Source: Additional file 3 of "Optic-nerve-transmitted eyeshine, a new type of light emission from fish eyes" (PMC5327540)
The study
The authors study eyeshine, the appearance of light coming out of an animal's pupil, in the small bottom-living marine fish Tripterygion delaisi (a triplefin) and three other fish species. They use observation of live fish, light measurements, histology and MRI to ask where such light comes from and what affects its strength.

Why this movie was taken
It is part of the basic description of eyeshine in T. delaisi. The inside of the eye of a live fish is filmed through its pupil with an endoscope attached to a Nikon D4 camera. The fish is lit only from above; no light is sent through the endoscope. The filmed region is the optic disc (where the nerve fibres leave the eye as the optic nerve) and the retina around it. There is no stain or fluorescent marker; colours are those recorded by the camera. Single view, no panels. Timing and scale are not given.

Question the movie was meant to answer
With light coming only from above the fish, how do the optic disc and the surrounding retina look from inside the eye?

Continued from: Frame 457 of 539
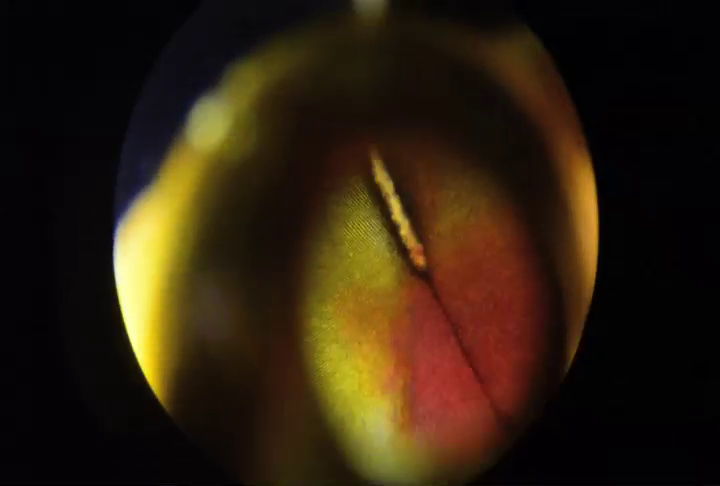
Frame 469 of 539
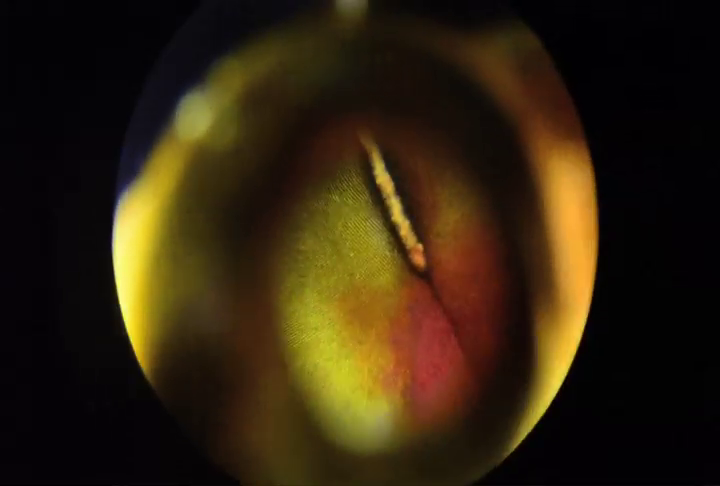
The triplefin's eye reverses direction again relative to the endoscope. Pupil-side tissue first uncovers slightly more of the seam, swings back, then quickly covers the seam end and the reddish far flank. On the opposite flank it withdraws, exposing more receptor rows. The whole rim of the retinal window shifts together and its width changes little, so displacement fits better than iris constriction. The bright band beyond the far margin widens as the rim moves away from it, probably front-of-eye tissue lit from above.

The disc hardly moves and regains some of its hidden upper end, supporting the earlier reading that its shortening was geometric. The far red area darkens as the margin approaches, while the pink zone deepens in hue without losing its border at the seam. Lasting tissue differences and changing light path therefore probably both contribute. The disc brightens by about a tenth as it is uncovered, yet the outer row-bearing retina is still brighter than the disc, so the comparison depends on lighting and viewing direction.

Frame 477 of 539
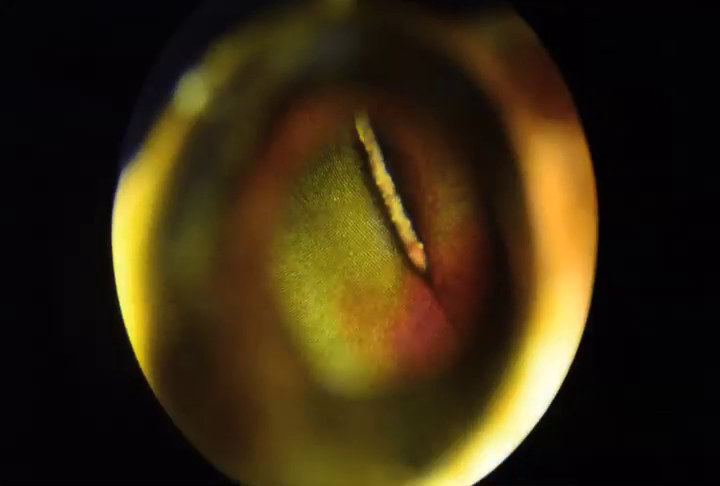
The triplefin's eye tilts relative to the endoscope along a new direction, slowly at first and then faster. Pupil-side tissue rises over the lower retina and seam end and clears the disc's opposite end, while the disc itself hardly moves. The lower margin advances further than the upper one retreats, so the window shrinks somewhat. Displacement still explains most of this, but a small iris contribution cannot be excluded.

The disc's upper end returns as a full bright strip, confirming that its earlier shortening was geometric. The outer row-bearing retina that rivalled the disc is partly covered, and what remains visible dims; the disc stays about as bright and is again the brightest part of the fundus. Retinal return thus seems to depend more on lighting and viewing angle than disc return does, as expected for diffusely scattering nerve tissue, though light through the head remains possible. The pink zone shrinks and dulls as it is covered, without losing its seam border.

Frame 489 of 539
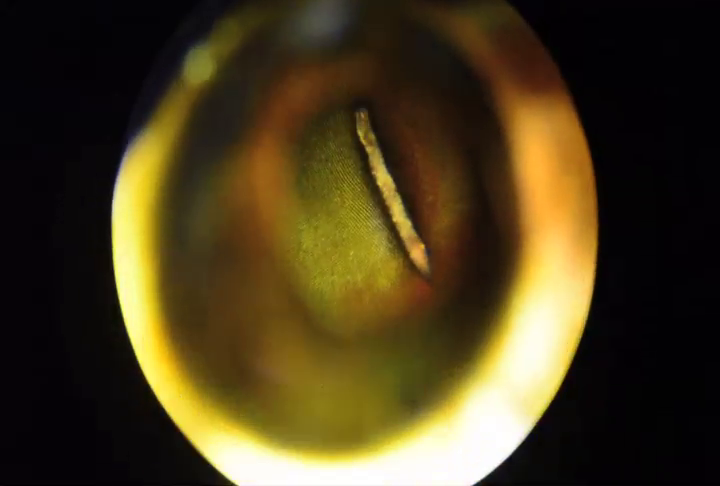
The triplefin's eye keeps tilting relative to the endoscope, in an early shift, a near-pause and a late step, and probably also moves slightly away from it. Pupil-side tissue rises over the lower retina and creeps in from both flanks, while it retreats less at the disc's upper end. The lit front-of-eye tissue closes into a nearly continuous ring below and also draws inward, yet the disc keeps its size. More distance could shrink the near structures this way while leaving the retinal image almost unchanged. That explains the smaller window without iris constriction, though a small iris contribution remains possible.

The seam and most of the pink zone are hidden again. The disc's upper end clears to show the dark rim running around it, supporting a border of pigment or shading around the nerve exit. The outer retina dims strongly as it is covered, whereas the row-bearing retina next to the disc brightens slightly, so the loss comes from veiling and not from a general change in light or receptors. The disc remains the brightest fundus tissue, as diffuse nerve scattering or light through the head would both allow.

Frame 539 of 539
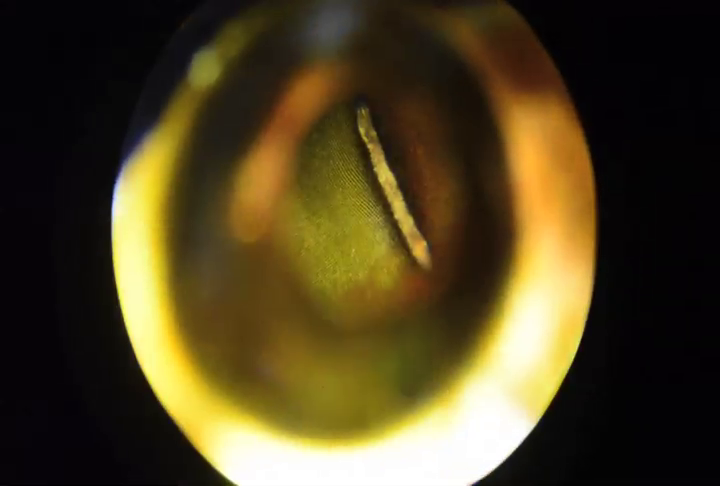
The triplefin's eye tilts further relative to the endoscope, holds that alignment, then swings quickly back close to where it began. Pupil-side tissue rises over the lower retina and disc tip, stays there, and withdraws at the end, while the disc hardly moves. Such a rapid, lopsided and reversible change fits eye or instrument movement better than an iris response. The reddish tissue by the tip disappears and returns in place, so it was only hidden.

A diffuse reddish haze beside the row-bearing flank condenses into a bright, blurred crescent that shifts relative to the retina. It is probably light bent near the lens edge or returned by front-of-eye tissue, not a new retinal patch.

The disc stays brighter than the adjoining retina throughout, even as its tip is veiled, and receptor rows still end at its dark rim. Diffuse scattering by lightly pigmented nerve tissue remains plausible, but the movie ends without distinguishing light entering through the pupil from light passing through the head.

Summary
The triplefin's photoreceptors and pigment epithelium line the back of the eye, while ganglion-cell axons leave through an elongated optic disc. The pale disc interrupts the receptor layer and probably scatters light diffusely, with little pigment in front of it; light arriving through the head could add to this. At frame 1 the disc shines between two unequally bright flanks of retina, one crossed by probable vessels. Refocusing by frames 67–135 reveals a fine lattice, probably cones, ending at the disc's dark rim. Until about frame 240 pupil-side tissue rocks steadily, about every 13 frames, probably with gill ventilation. From about frame 243 larger shifts between eye and endoscope uncover and hide different retinal areas. A dark seam appears at the disc tip by frame 269 and is long by 425–457. Misalignment hides the disc at frame 377; it is back by 397. Tilting from about frame 470 covers the seam again, and alignment partly recovers by 539. Displacement explains these changes better than an iris response; no change in retinal physiology is demonstrated.

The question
Under light from above, the optic disc appears as a narrow, sharply bounded, pale strip, brighter than the adjoining retina on both sides (frames 1, 269, 425, 539). The surrounding retina is dimmer but not black: over the receptor lattice it returns long and middle wavelengths about equally and little short-wavelength light, and around the seam mostly long wavelengths. The movie answers the question of appearance clearly for this eye, but the ranking of brightness only partly. Outer retina matches or exceeds the disc at frames 247, 335–357 and 457–473, so illumination and viewing angle matter. Without calibrated exposure, the difference cannot be quantified. This movie alone does not show the light's route. In a companion recording of a live triplefin by the same authors, the pupil's glow took on each hue of a light aimed at the top of the head while the snout, lit separately, did not change. That supports a route through the head, but does not show how much of the disc's light here comes that way.

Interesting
1. Fine, cross-hatched rows run up to the disc (frames 135, 357, 539). They fit the regular square mosaic of twin and single cones known from this species (PMC5732991), which samples the image evenly. I am confident they are receptors, but less sure of the spacing, because camera sampling may distort the rows. Imaging one patch at several magnifications, then flat-mounting it, would test this.

2. A straight seam continues from the disc tip and divides long-wavelength zones (frames 269, 425, 457). It is probably the retained embryonic fissure with its falciform process, since a gap of this kind runs nasal-ventrally from the optic nerve head in this species (PMC5732991). Confidence is fairly high for the fissure and low for vessels inside it. Serial histology and vascular labelling along the seam would settle both.

3. Retinal areas differ in the wavelengths they return, and the boundaries largely stay with the tissue although hue and strength vary (frames 357–425). Regional pigment or choroidal blood could filter light. Some may be transmitted through the eye wall, as in scorpionfish, where such light is shifted toward long wavelengths (PMC5943592). I am fairly sure of regional differences, unsure of their cause. Spectral imaging while separately shading the pupil, the eye wall and the head, followed by histology of the same regions, would test this.

